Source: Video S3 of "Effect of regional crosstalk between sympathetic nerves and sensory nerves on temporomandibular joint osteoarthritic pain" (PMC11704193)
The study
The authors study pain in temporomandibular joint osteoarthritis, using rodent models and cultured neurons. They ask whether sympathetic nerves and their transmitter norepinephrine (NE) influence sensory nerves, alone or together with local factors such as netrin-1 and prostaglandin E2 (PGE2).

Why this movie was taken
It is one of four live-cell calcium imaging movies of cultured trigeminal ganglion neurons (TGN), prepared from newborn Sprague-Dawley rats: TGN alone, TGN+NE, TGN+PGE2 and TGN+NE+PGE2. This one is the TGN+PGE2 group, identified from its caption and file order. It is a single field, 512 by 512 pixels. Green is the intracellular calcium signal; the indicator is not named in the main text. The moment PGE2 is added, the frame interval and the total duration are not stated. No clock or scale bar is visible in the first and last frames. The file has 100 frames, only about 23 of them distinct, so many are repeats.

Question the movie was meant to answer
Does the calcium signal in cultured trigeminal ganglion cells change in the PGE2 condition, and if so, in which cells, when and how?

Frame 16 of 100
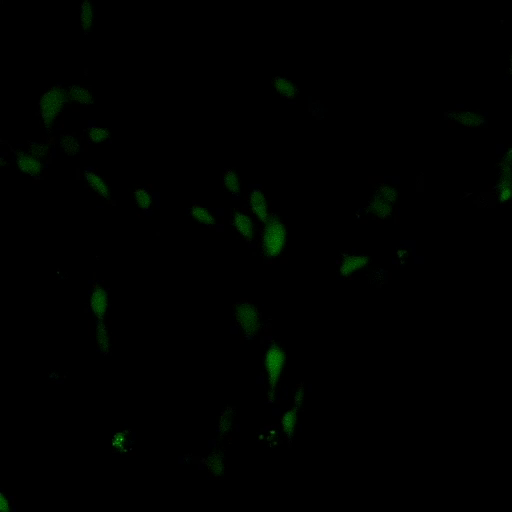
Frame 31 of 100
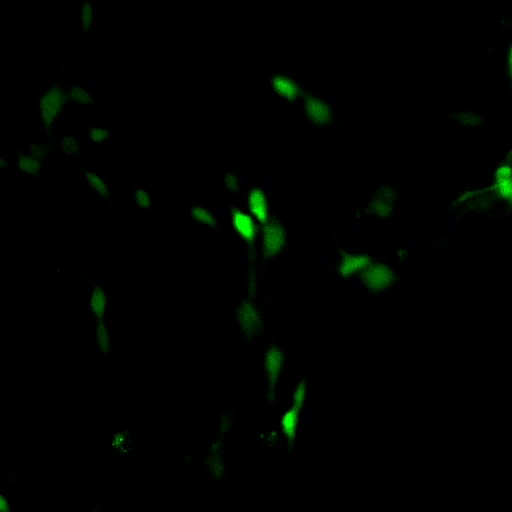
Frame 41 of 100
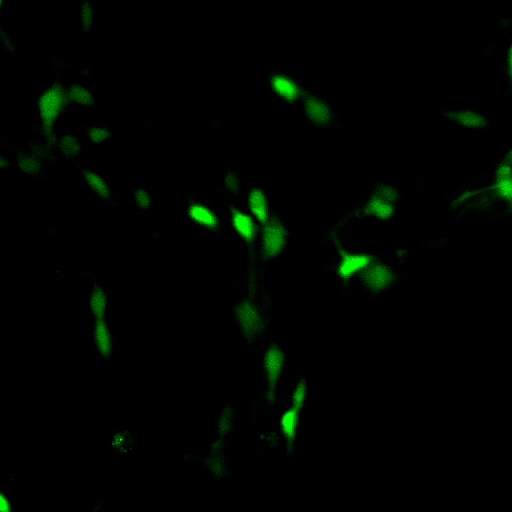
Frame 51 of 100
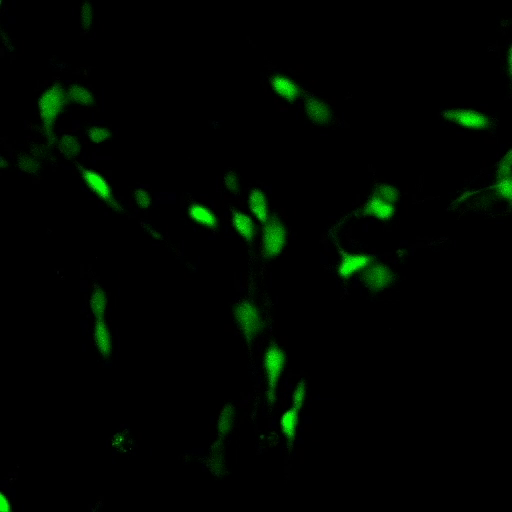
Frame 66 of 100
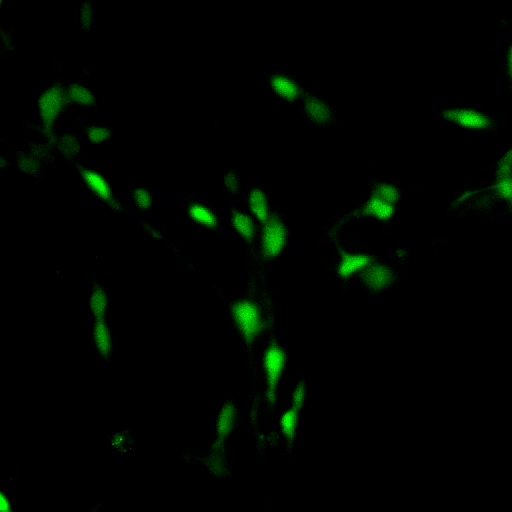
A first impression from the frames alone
Calcium rises follow the order of contact along a chain of cells and a process. Seen: the nearly dark rounded soma lights first (by frame 28). The angular cell it touches climbs in steps to frame 36. The curved process lights from the angular cell's end outward (frames 36 to 47), the nearer far-end soma becomes bright by frame 47, and its partner rises later and less. The chain thus seems to begin one cell earlier than the angular cell. Inference: contact, ATP or gap-junction signalling could relay a PGE2 response. Against this, the angular cell and nearer soma began small rises early, and five elements can fall into order by chance.

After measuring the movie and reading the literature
Neighbouring nerve-ganglion cells light up in order
In one movie of cultured nerve-ganglion cells exposed to a pain-related signal, four neighbouring cells brighten one after another, but the process between them lights in two halves, each copying its own cell, so the movie does not show a signal being passed along.

What cannot be tested comes first: nothing in this movie blocks signalling between cells, and no marker shows which outline belongs to which cell. The cause of the sequence is therefore untested. What can be judged is the order, and how the process lights.

The order is there in one chain. Four of four somata reach half their rise in the sequence described, at samples 5.7, 7.3, 8.6 and 9.7 of only 20 real samples. First onset is less clear, since the rounded soma and the angular cell begin in the same sample.

The process does not carry a visible wave. A wave would delay each place a little more than the last. Instead, segments at 6-24 pixels copy the angular cell, and all six segments from 30 to 66 pixels copy the far soma, both rising and fading. A delayed copy of the angular cell fits those six worse. Two neurites that meet is the simplest reading; it is inferred from one process. Three other processes behave in three ways: one fills with its soma, one lags gradually, and one lights first in its middle. So the result holds for this process only.

The soma order by itself is weak evidence. Four random responders give it 4% of the time, and it was chosen by eye. Yet the field is not fully random. Monotone chains of four number 12 of 64, against 5.2 when shuffled. Fifteen pairs within 20 pixels are closer in half-rise than chance (p=0.006), also without this chain (13 pairs, p=0.007). For touching pairs the effect fades to p=0.09 when one cell of each of the three tightest pairs is dropped, and first onsets do not cluster. Related cells or split outlines could produce it.

I had counted a second contact against relay, because the cell at its end half-responds about five samples later. A closer look shows that cell starting a weak rise as the process lights. That case is ambiguous and is withdrawn.

No other movie helps: untreated cells are almost silent, NE activates 11 of 33, and NE+PGE2 drives 45 of 45 nearly at once.

The paper does not discuss the sequence, though Figure 12 shows parts of it; its 'Before' panel already has the rounded soma lit. Coupling between cultured trigeminal cells is known. The sequence is real, a wave along this process is unlikely, and a short-range relay is possible but unproven.

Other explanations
RELAY by contact, ATP or gap junctions: about 25%. For: 9 touching pairs differ by 1.08 samples against 2.02 shuffled (p=0.017); 15 pairs within 20 px, 1.22 against 2.01 (p=0.006); still there without the chain (7 pairs p=0.018; 13 pairs p=0.007); absent at 20-60 px (p=0.78); no planar sweep (R2 0.09, p=0.34); cell x248,y318 starts a weak rise when the process reaching it lights. Against: dropping one cell of the three tightest pairs leaves 5 touching pairs and p=0.09, though 10 pairs within 20 px keep p=0.014; first onsets show no clustering (p=0.29); cells 1 and 2 start together; several tests were tried without correction. Relay by a diffusing factor needs no wave in the process, so the two-compartment result does not exclude it.
ONE SLOW WAVE ALONG THE PROCESS: about 7%. Against: plateaus and fading. For: a different process, running down from soma x51,y109, does lag gradually, 7.7 to 8.7 over about 30 px (10.4 in its dim last segment), near other somata whose light may mix in.
ARTEFACT (drift, focus, clipping, repeats): about 3%. Some cells dip or brighten at s5, as if fluid was added or focus moved; saturation affects peaks, not order.

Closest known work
Nearest paper opened: PMC7148261 (passages), a review of trigeminal ganglion cross-talk. It cites Spray et al. 2019 for functional gap junctions between cultured mouse trigeminal neurons and glia, recorded electrically. Same: neighbouring cultured trigeminal cells can signal. Differs: PGE2, imaging only, no coupling test here. Left as new: only a suggestive closeness in timing of near cells under PGE2, in one field.
PMC8909456 (opened, passages): gap-junction coupling between trigeminal neurons rises from about 2% to 13% in an itch model; dye coupling in intact ganglia.
PMC9861983 (opened, passages): Fluo-4 AM in mouse trigeminal culture, neurons and satellite glia respond to Yoda1; passages read do not treat onset order.
Suadicani et al. 2010, 'Bidirectional calcium signaling between satellite glial cells and neurons in cultured mouse trigeminal ganglia': seen only as a cited title, not read; searches did not find it. By title the closest of all.
PMC2063498 (abstract only): PGE2 potentiates P2X3 currents; makes an ATP route plausible, no more.

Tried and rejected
Field drift: none, though one debris object moved about 0.6 px. Glare from the rounded soma as cause of the angular cell's rise: rejected, its far side rises. Planar sweep of PGE2: R2 0.09, p=0.34. Clipping as sole cause of the process lag: rejected, similarly bright segments differ and fading differs. Delayed copy of the angular cell along the process: worse fit in 6 of 6 far segments.
Withdrawn: cell x248,y318 as proof against relay.
Other processes are mixed: of 3 examined, one fills with its soma (half-rise 6.5-6.6 to 64 px), one lags gradually, and one (from soma x98,y186) lights earlier at 50-80 px (9.5) than near the soma (9.9-10.3). A fourth output was cut off and is not used.
A 20%-rise neighbour test in a check is discarded: its shuffled means (about 6 samples) show failed interpolation in some cell.

